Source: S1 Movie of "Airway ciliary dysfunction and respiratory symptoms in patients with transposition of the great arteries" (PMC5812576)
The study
The authors recruited patients with transposition of the great arteries, a heart defect thought to involve left-right patterning. They measured nasal nitric oxide, filmed cilia from nasal scrapes, recorded respiratory symptoms and sequenced exomes, to ask whether respiratory cilia function is altered in these patients.

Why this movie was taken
It is the healthy control sample, for comparison with films from patients. In the study, nasal tissue is collected by curettage of the inferior nasal turbinate with a Rhino-Probe and processed for video-microscopy; a blinded panel assesses ciliary motion and beat frequency. The movie is a single greyscale panel of nasal epithelium, with no fluorescent marker or colour code evident. There are 172 frames of 260 by 188 pixels. Frame interval and playback speed are not stated in the text available. A white scale bar is at lower right, but its length is not given. No clock or text label is visible in the first and last frames.

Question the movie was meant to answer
How do the cilia on this control epithelium move, both in the form of their stroke and in relation to their neighbours?

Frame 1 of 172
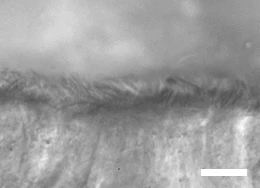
This is a strip of nasal epithelium seen side-on: columnar ciliated cells stand shoulder to shoulder, their lateral borders faintly visible as lines running down from the surface, and their apical faces carry a continuous fringe of motile cilia projecting into the fluid. The dark band at the cilia's base is probably the apical cell border with its densely packed basal bodies, which anchor and orient the cilia. In healthy airways generally, each cilium is a 9+2 axoneme whose dynein arms slide neighbouring doublets using ATP. Regulated sliding gives a stiff, extended effective stroke and a bent recovery stroke, and hydrodynamic coupling staggers neighbours into metachronal waves that move mucus. This control sets the reference for stroke form and coordination against which patients' cilia will be judged.

At this instant the fringe looks well populated, with no obvious bare stretch. Cilia lie in local groups sharing a tilt, but the tilt differs along the edge: one central group slants one way, while the group beside it slants the opposite way and, near its tips, appears to fold over. That fits neighbouring patches caught at different phases of the beat, though one still frame cannot separate this from fixed differences in orientation, nor show that anything is beating.

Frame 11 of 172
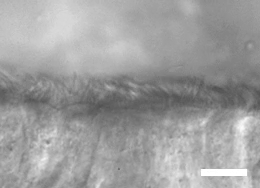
The cilia are actively beating, and neighbouring patches pass through different phases in sequence. The group whose tips were folded over forms a low arch, and that folded crest then travels along the epithelium, away from the central group. Behind it, cilia take up the central group's slant, so by now the same tilt extends into ground that was leaning the opposite way. The cell bodies and apical border stay put, so the shafts are bending on fixed basal bodies. This favours beat phase over fixed orientation as the cause of the differing tilts in frame 1.

The moving phase boundary is what a metachronal wave would produce, probably through dynein-driven bends timed by fluid coupling between neighbours. The central group changes less, perhaps because it is in a slower part of its cycle. At the far end beyond it, cilia now reach out straighter into the fluid. No patch has clearly completed a cycle, so I cannot yet tell effective from recovery stroke, and a particle in the overlying fluid has barely moved.

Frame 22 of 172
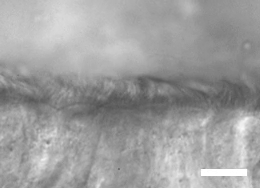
The central cilia are now leaving the slant they held earlier, as a second phase boundary passes into them. Their tips first gather into a sharp leading edge. Behind it the shafts swing up until, by now, they stand nearly upright, while cilia just ahead still lie over as long, extended arcs. This edge advances the same way as the earlier folded crest. That crest has flattened by about frame 16 into one low line of arcs reaching toward the far end, where a rounded arch then rises. The arch may be the same wave or a new fold in the far-end cilia. Two boundaries following the same direction favour repeating metachronal waves. The central group's earlier stillness was therefore probably a pause at one end of the stroke, not poor motility.

The particle in the fluid, and a faint strand above the fringe, edge backward against the wave's travel. If that drift reflects ciliary propulsion, the effective stroke points opposite to the wave (antiplectic coordination). This is the textbook pattern, but a six-species tracheal survey found wave and transport running the same way (PMC8827335), so it cannot be assumed here. The drift is too small to settle it.

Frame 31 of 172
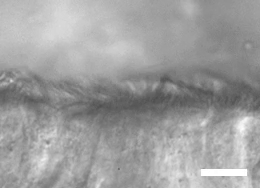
The cilia behind the second crest are now sweeping back to the long, extended slant, so a patch is returning to its earlier pose for the first time. Shafts that stood upright or leaned forward with the wave swing the opposite way within a few frames, and this change spreads toward the centre. Meanwhile the crest creeps forward, its tips hooked over, into arcs that have barely left their slant. That creep is the wave passing from cilium to cilium, so it does not time any one cilium's return. The backward sweep looks quick and the arch ahead looks bent, which would fit an effective stroke opposing the wave, with dyneins on opposing sides of the axoneme probably driving the two phases. The return still has to be timed in one patch.

At the near end, cilia gather into what looks like a third crest, about three scale-bar lengths behind the second, supporting a repeating wave. The strand keeps drifting backward and settles toward the tips, but the particle stops and then turns forward, so its earlier movement is weak evidence for flow.

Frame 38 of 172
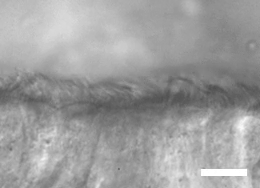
The backward sweep is now spreading through the cilia behind the second crest, so most of that stretch is back at the long, extended slant. Shafts that stood upright there have leaned over within about four frames, and the swept region gains roughly a scale-bar length. The crest advances only a fraction of that, so the swept front is catching up with it. The crest itself opens from a hooked peak into a rounded arch, probably because a bend is travelling along the shafts as they recover, though overlapping cilia hide which limb is base and which is tip.

The third crest also advances and rounds into an arch, still about three scale-bar lengths behind, so the repeating wave holds. At the far end, cilia that leaned forward have swept back near frame 32 and now form curved, backward-leaning arcs.

The particle moves forward by about 0.1 scale-bar lengths, with the wave and against both backward sweeps. Its earlier backward drift should therefore not count as evidence of propulsion, and which sweep is effective still rests on stroke shape and speed.

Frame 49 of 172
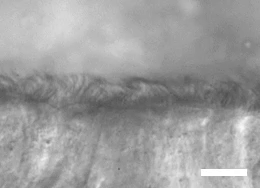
The central cilia are entering recovery again. They last held this pose, with the crest just forming, near frame 17, so one central beat takes about 32 frames. Their long backward slant lifts into a folded arch, while cilia between this group and the near end swing upright or lean forward. Probably dyneins on the opposite side of the axoneme are now pulling the bend back, in a sequence shared by neighbours.

The second crest flattens as it creeps forward, then gives way to short, steep shafts. Beyond it, far-end cilia that curved backward now stand as a dense, nearly upright tuft, as expected when the next patch follows in phase.

The central arch lies only about two scale-bar lengths behind that tuft, so the earlier three-length spacing was not a fixed wavelength; spacing differs between patches even where one patch repeats itself closely. The particle drifts backward by about 0.1 scale-bar lengths, undoing its last advance, so it still gives no reliable flow direction.

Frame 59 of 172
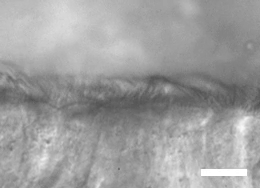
Cilia at the near end are making the backward sweep. Within about seven frames their low arch opens into long, nearly straight shafts leaning against the wave, and the boundary between swept and forward-leaning cilia moves along with the wave. Tips then reach above the rest of the fringe, but by frames 57–59, as they stand out, those tips are already starting forward. The fringe is therefore tallest around the end of the sweep and the start of the return, so height alone does not mark the sweep as the effective stroke. Tilt out of the focal plane could also exaggerate it. The straight shafts of the sweep against the low arch before it remain modest support.

The central crest creeps forward about 0.4 scale-bar lengths, with forward-leaning shafts following behind it. Ahead of it, the far-end tuft stays fairly upright until about frame 57, then much of it quickly gives way to long, backward-slanted arcs. Two separate patches therefore sweep at nearly the same time, probably by the same alternating dynein activity.

From frame 53 the particle moves forward, against both sweeps, so they do not visibly carry it with them.

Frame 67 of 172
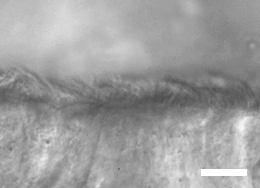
The effective stroke is now passing from the near-end cilia to their neighbours in the direction of the wave, while each of those neighbours leans backward, the arrangement expected of antiplectic coordination if this sweep is the effective one. The cilia between the near end and the central crest, low and blurred together before, become backward-slanted shafts by about frame 63, extending the swept stretch by roughly a scale-bar length. The near-end cilia that swept first are already bending into a rounded arch as recovery begins, probably because dynein activity is switching sides of the axoneme.

Just behind the central crest, shafts that leaned forward also begin to swing back near frames 64–65, about 33 frames after the same cilia last did so. The crest itself advances about 0.3 scale-bar lengths and flattens as the gap beneath it closes. At the far end, the long arcs reach further along the epithelium and replace much of the remaining upright tuft.

The particle moves forward until frame 65, against the presumed effective stroke, then turns back, so the movie still shows no net transport to confirm that direction.

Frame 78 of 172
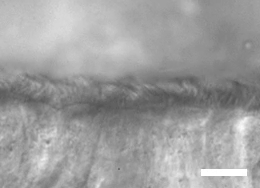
The central sweep finishes and recovery then takes over most of the fringe. Just behind the older central crest, cilia keep swinging backward until about frame 76, following those that began near frame 65. By frame 78 several patches are low and folded, and no long, straight sweep is evident. The near-end cilia that led the last effective stroke have sunk from their arch into short, hooked shafts. Their neighbours, which swept next, have gathered by about frame 69 into their own low crest, which creeps forward. Recovery is therefore following the same cell-to-cell order as the sweep.

The older crest moves about a third of a scale-bar length and tightens from a long arc into a compact hook, probably as dynein-driven bends travel toward the tips. At the far end, long backward arcs give way to short, steep shafts about 29 frames after the earlier upright tuft, a little sooner than the centre's 32.

Crests now lie about one to two scale-bar lengths apart. The particle drifts steadily backward by about 0.1 scale-bar lengths, undoing its forward movement, so it is rocked and not carried away.

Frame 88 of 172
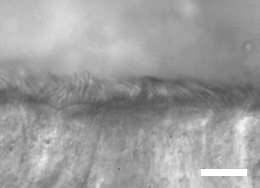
The effective stroke has resumed from the older central crest out to the far end. The compact hook loosens into steep shafts by about frame 81, and by frames 86–88 these cilia lie in long, backward-slanted arcs. They last swept near frame 50, about 34 frames ago. Far-end cilia, still steep or leaning forward at frame 81, make the same switch within about five frames, but only about 25 to 27 frames after their last sweep. The two patches sweep almost together, so no clean wave separates them. Their unequal intervals suggest that this is a coincidence of two rhythms and not tight coupling.

Behind them, the low crest creeps forward about 0.4 scale-bar lengths and sharpens into a hook, at the place where the previous crest stood about 33 frames earlier. Cilia toward the near end stand upright or lean forward, probably late in recovery, before dyneins drive their next sweep.

The particle barely moves although both nearby patches sweep, leaving transport unresolved.

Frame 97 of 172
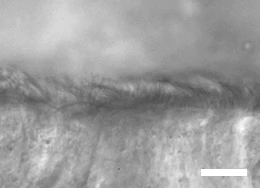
The effective stroke has returned to the near end and is passing to the next cilia along the wave. Near-end shafts, short and blurred at frame 88, rise by about frame 93 into long, straight, backward-slanted bundles whose tips again stand above the rest of the fringe. Their neighbours, upright until about then, lean backward by frames 95–97, some already as low arcs. That is the same order as the previous round, which reached this pose near frame 59. The roughly 35-frame interval is close to the centre's 32–33 but clearly longer than the far end's, so beat timing differs between patches.

The crest ahead creeps forward about 0.4 scale-bar lengths as its trailing shafts swing from forward-leaning to upright, then flattens by frame 97. Beyond it, cilia that had just swept lift into a rounded arch from about frame 91, probably beginning recovery as dynein activity switches sides. The particle barely moves, so net transport remains untested.

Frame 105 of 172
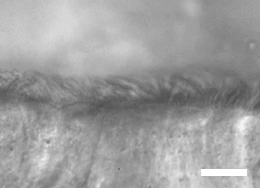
Two halves of the beat are running side by side: the effective stroke is passing into the centre while far-end cilia recover. Central cilia that stood upright at frame 97 lean backward by about frame 100, and by now the swept stretch reaches over a scale-bar length further along the wave. Just ahead, the next crest sharpens and rounds into an arch, and near-end cilia, having swept first, curl into their own.

At the far end, the long arch advances and breaks up by about frame 104, exposing short, forward-leaning shafts beneath it. The lower shafts lean forward while the arch still bends back above them, as expected if dyneins start the recovery bend near the base and the tips trail, though overlap prevents tracing one cilium. Similar forward-leaning shafts preceded the last sweep, near frame 81, so the local 27-frame rhythm still fits.

The particle drifts steadily forward by about 0.1 scale-bar lengths, against the presumed effective stroke. Return flow in the sample could explain this, but it leaves stroke direction unconfirmed.

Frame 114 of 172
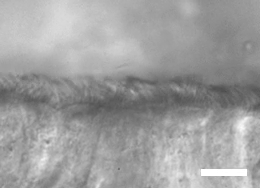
The far-end cilia have fired another effective stroke while the centre folds into recovery. Far-end shafts that leaned forward come upright by about frame 108 and lean backward by frames 111–114. Sweeps there near frames 57, 84 and 110 give two intervals of about 27 frames, so this patch keeps a fairly regular beat.

The crest beside it arches over, then flattens by frame 113. Behind it, from about frame 109, tips of the centrally swept cilia gather into a new crest, about one scale-bar length away, whose forward edge stretches low over its neighbours. Probably dyneins have switched sides there, starting the next recovery wave. Toward the near end, the long arch gives way to more upright shafts.

The particle drifts backward by about 0.1 scale-bar lengths, undoing its previous advance. Here it moves with the far-end sweep, but it moved forward during the sweep near frame 57 and hardly at all near 84. The fluid oscillates, then, without a fixed timing to this one patch, and net transport remains unshown.

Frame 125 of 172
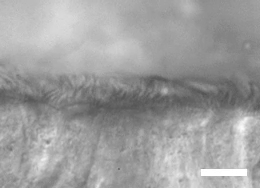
The effective stroke has reached the cilia between the central crest and the far-end patch. Their flattened arch gives way to upright shafts by about frames 116–118, then to long backward arcs by frames 121–123, again a quick sweep. They last swept near frames 50 and 84, so they repeat every 34–36 frames, in step with the central wave that reaches them each time. They now follow the far-end patch by roughly eight to ten frames, whereas the two swept together near frame 84. That growing lag is what a slower patch beside the 27-frame far end should produce, so the two are drifting in phase and the wave from the centre has not reversed.

The far-end cilia, having already swept, curl into hooked shafts, probably as dyneins switch sides to start recovery. The central crest advances about 0.4 scale-bar lengths and tightens, while the cilia behind it lean forward late in recovery. At the near end, long backward shafts again rise above the fringe by frame 125, about 32 frames after the last such sweep and close to the earlier 35, so this patch also beats more slowly than the far end.

The strand drifts backward and fades into the tips, but the particle barely moves, leaving net transport unproven.

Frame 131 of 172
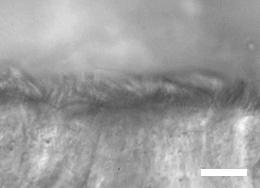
The far-end cilia are finishing recovery: their hooked shafts unroll by about frame 127 and lean forward together by frame 131. They last held this pose near frame 105, so the rough 27-frame rhythm still fits there, and dyneins are probably about to drive another sweep.

The cilia just behind that patch, which swept most recently, start recovery as their long backward arcs lift into a rounded arch. At the near end, the straight shafts likewise fold into an arch. Behind the central crest, shafts upright near frame 127 lean backward by frames 129–131 as the effective stroke reaches them, while the crest itself flattens and creeps forward slightly. This stretch looked much the same near frame 98, about 33 frames ago, so the centre also repeats faithfully. Separate patches thus occupy different beat phases side by side, each on its own rhythm.

The particle drifts forward by about 0.1 scale-bar lengths as the nearby far-end cilia swing forward. The same pairing held at frames 97–105 but not at 57–65, so the link is loose and no net transport follows.

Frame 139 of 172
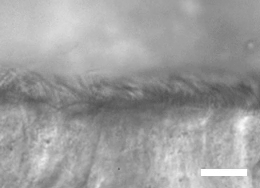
The effective stroke is now running in two separate places, while the centre folds into recovery. At the far end, shafts that leaned forward at frame 131 come upright by about frames 134–135 and tilt backward by frames 138–139. Together with the sweeps near frames 57, 84 and 110, this makes a third interval of about 27 frames, so that patch keeps a steady rhythm.

Next to the near-end arch, short shafts that leaned forward become long backward-slanted bundles by about frame 138. They follow the near-end sweep in the usual order, roughly 35–38 frames after their own last one, so beating there is slower than at the far end but still repeats.

Centrally, cilia that had just swept gather into a low, hooked crest, probably as dyneins switch sides. Ahead of it, the older crest rounds up, then loosens into separate arcs, and the long arch beyond collapses into steeper shafts. The particle stops its forward drift near frame 135 and turns back as the far-end sweep begins, so it rocks without a net gain over the interval.

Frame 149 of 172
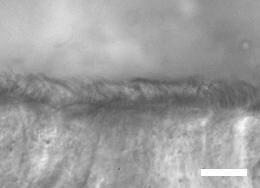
Recovery now dominates the centre, while the effective stroke has ended at the far end. The newer central crest extends forward, and the older crest rounds into an arch by about frame 144, then flattens. Backward-slanted shafts separate the two until about frame 146. By frame 149 their bent-over tips form one low, nearly continuous roof over about 1.4 scale-bar lengths. Neighbouring patches are probably folding together as dyneins drive the recovery bend outward, keeping shafts near the cell surface, although overlap at different depths could exaggerate the merger.

Far-end cilia hold their backward slant until about frame 147, then curl into short arcs. They curled similarly near frame 125, fitting their roughly 27-frame rhythm. Near-end cilia show a rounded arch extending forward, so recovery is following the sweep there too.

The particle drifts backward by about 0.1 scale-bar lengths, and a blurred body higher in the fluid shifts back with it. The two moving together suggests that a whole layer of fluid is rocking, not that the nearest patch alone is pushing the particle, and its back-and-forth record still shows no net transport.

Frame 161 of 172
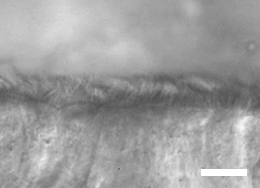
The cilia between the central crest and the far-end patch have made another effective stroke, breaking up the shared recovery roof. There, short shafts lean backward by about frame 153 and become long, backward-slanted arcs by frames 159–161, roughly 32–35 frames after their last comparable sweep. The crest behind them stays in recovery: it advances about 0.6 scale-bar lengths, peaks near frames 155–157, then rounds over, with forward-leaning shafts following it.

Far-end cilia uncurl, lean forward by frames 155–159 and are nearly upright by frame 161, again on the 27-frame rhythm and probably poised to sweep. Near-end cilia regain long backward shafts at about frame 161, after sweeps near 59, 93 and 125. This patch therefore repeats every 32–36 frames, regular but slower, perhaps from local differences in dynein activity or fluid load.

The particle and a blurred body higher up both drift forward by about 0.1 scale-bar lengths, suggesting broader fluid motion than local rocking, still against the presumed effective stroke.

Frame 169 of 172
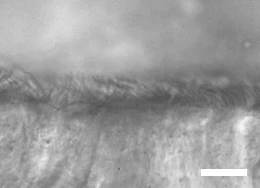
The effective stroke is sweeping the centre and the far end almost together, while the cilia between them begin recovery. Far-end shafts, nearly upright at frame 161, lean backward by about frames 165–166. This is the fourth roughly 27-frame interval there, so dynein-driven cycling in that patch is steady. Centrally, forward-leaning shafts give way to long backward bundles, which cover much of that stretch by frame 169. The crest just ahead sharpens until about frame 165, then flattens. Beyond it, the arcs that swept last lift into a blurred arch that creeps forward. Between the near end and the centre, shafts still lean forward late in recovery until about frame 168.

Near-end cilia fold from straight shafts into a rounded arch by frames 168–169, repeating their sweep-then-bend sequence. The control epithelium thus alternates an extended backward sweep with a bent return, coordinated locally and not across the whole fringe.

The particle drifts backward by about 0.1 scale-bar lengths, undoing its previous advance. Both the centre and the far end sweep during this drift, so it cannot be credited to one patch, and net transport, and so the effective direction, remains unproven.

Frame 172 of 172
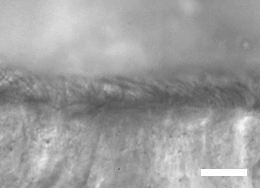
The effective stroke now starts in the cilia between the near end and the centre. Their shafts, which had leaned forward, stand upright by about frame 170 and swing backward by frames 171–172, the fastest movement in the fringe at this moment. At the centre the sweep is finishing: the small forward-leaning shafts just ahead fade by about frame 171, and backward-slanted shafts fill that gap by frame 172. The cilia at the far end hold their backward arcs, while near-end shafts lose their straight outline and settle into a lower arch, probably as dyneins switch sides for recovery. The blurred arch between centre and far end loses definition, so its phase is unclear.

The movie ends with every patch still cycling and none visibly immotile. This control therefore has a two-part beat passed locally between neighbours, with periods of about 26 frames at the far end, 33 in the centre and 35 at the near end; without a frame interval, that gives no frequency in hertz. The particle moves backward only slightly, so antiplectic coordination remains an inference from stroke shape, and clearance itself was not shown.

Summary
This nasal epithelium is a row of columnar cells whose motile cilia bend on fixed basal bodies. From other work, axonemal dyneins slide neighbouring doublets to drive these bends; the movie shows only the resulting motion. In each patch, forward-leaning shafts rise and sweep into a long backward slant (centre, frames 31–38; near end, 52–59), then fold into arches and hooks as they return. Folded crests travel opposite to the backward sweep, from the near end toward the far end, and neighbours usually sweep in that order (59–67, 93–105). The central wave is very regular: a new crest forms at the same place about every 33 frames and the whole patch looks alike at frames 17, 49, 82, 115 and 148. Coordination is still local, because patches keep different periods: about 26 frames at the far end (sweeps near 7, 32, 58, 82, 110, 135 and 162), 33 in the centre, 34–35 just beyond it and about 35 at the near end. All visible patches were still cycling at frame 172.

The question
The movie answers this partly. Stroke form is clear at patch level: an extended backward sweep and a bent return, best seen at frames 31–38, 52–59 and 97–105. The difference in speed is modest: shafts tilt back about 1.2 times as fast as they tilt forward in the centre, with little difference at the far end, and the fringe is not taller during the sweep than during the return. The forward creep of a crest is the wave passing between cilia, so it does not time the return. Overlapping shafts prevent tracing one cilium through a full beat. Neighbours are coordinated as short travelling waves within a patch, while patches drift in phase against each other. The crests move against the backward sweep, so the waves are antiplectic if that sweep is the effective stroke; bases leading and tips trailing on the forward swing (frames 100–104) supports this. Other work disagrees on whether airway waves run with or against transport (PMC8827335). Fluid transport was not demonstrated, and without a frame interval there is no frequency in hertz. One control cannot define the normal range.

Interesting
1. Patches in one fringe keep different rhythms, with a step from about 33–35 frames to 26 at the far end. The patch beside the far end sweeps with it near frame 84 but about ten frames later near 120, as two independent rhythms would predict. Fluid coupling may be too weak to lock cells with different intrinsic rates; zebrafish multiciliated tissue also shows frequency patches (PMC9940908). Confidence is high for the difference, low for the cause. Test with longer, timed recordings, frequency maps and changed viscosity.

2. Central crests cross about 1.7 scale-bar lengths in one beat while the cilia they pass sweep back within a few frames behind them. This could reflect cilia being recruited into recovery one after another. Confidence is moderate, because depth overlap could mimic it. Test by tracking sparsely labelled cilia at high speed.

3. The suspended particle rocks by about 0.1 scale-bar lengths with no net drift. It moved forward during far-end sweeps near frames 32 and 58, hardly at all near 82, and backward near 110 and 162, so no single patch sets its timing. Two mixed periods, near 24 and 32 frames, describe its path well, close to the periods of the far end and centre. A blurred body higher up rocks in step. The fluid there may therefore sum the pull of patches with different rhythms. Confidence is moderate for the mixing, low for the absence of clearance with one particle. Test with tracer beads at several heights.

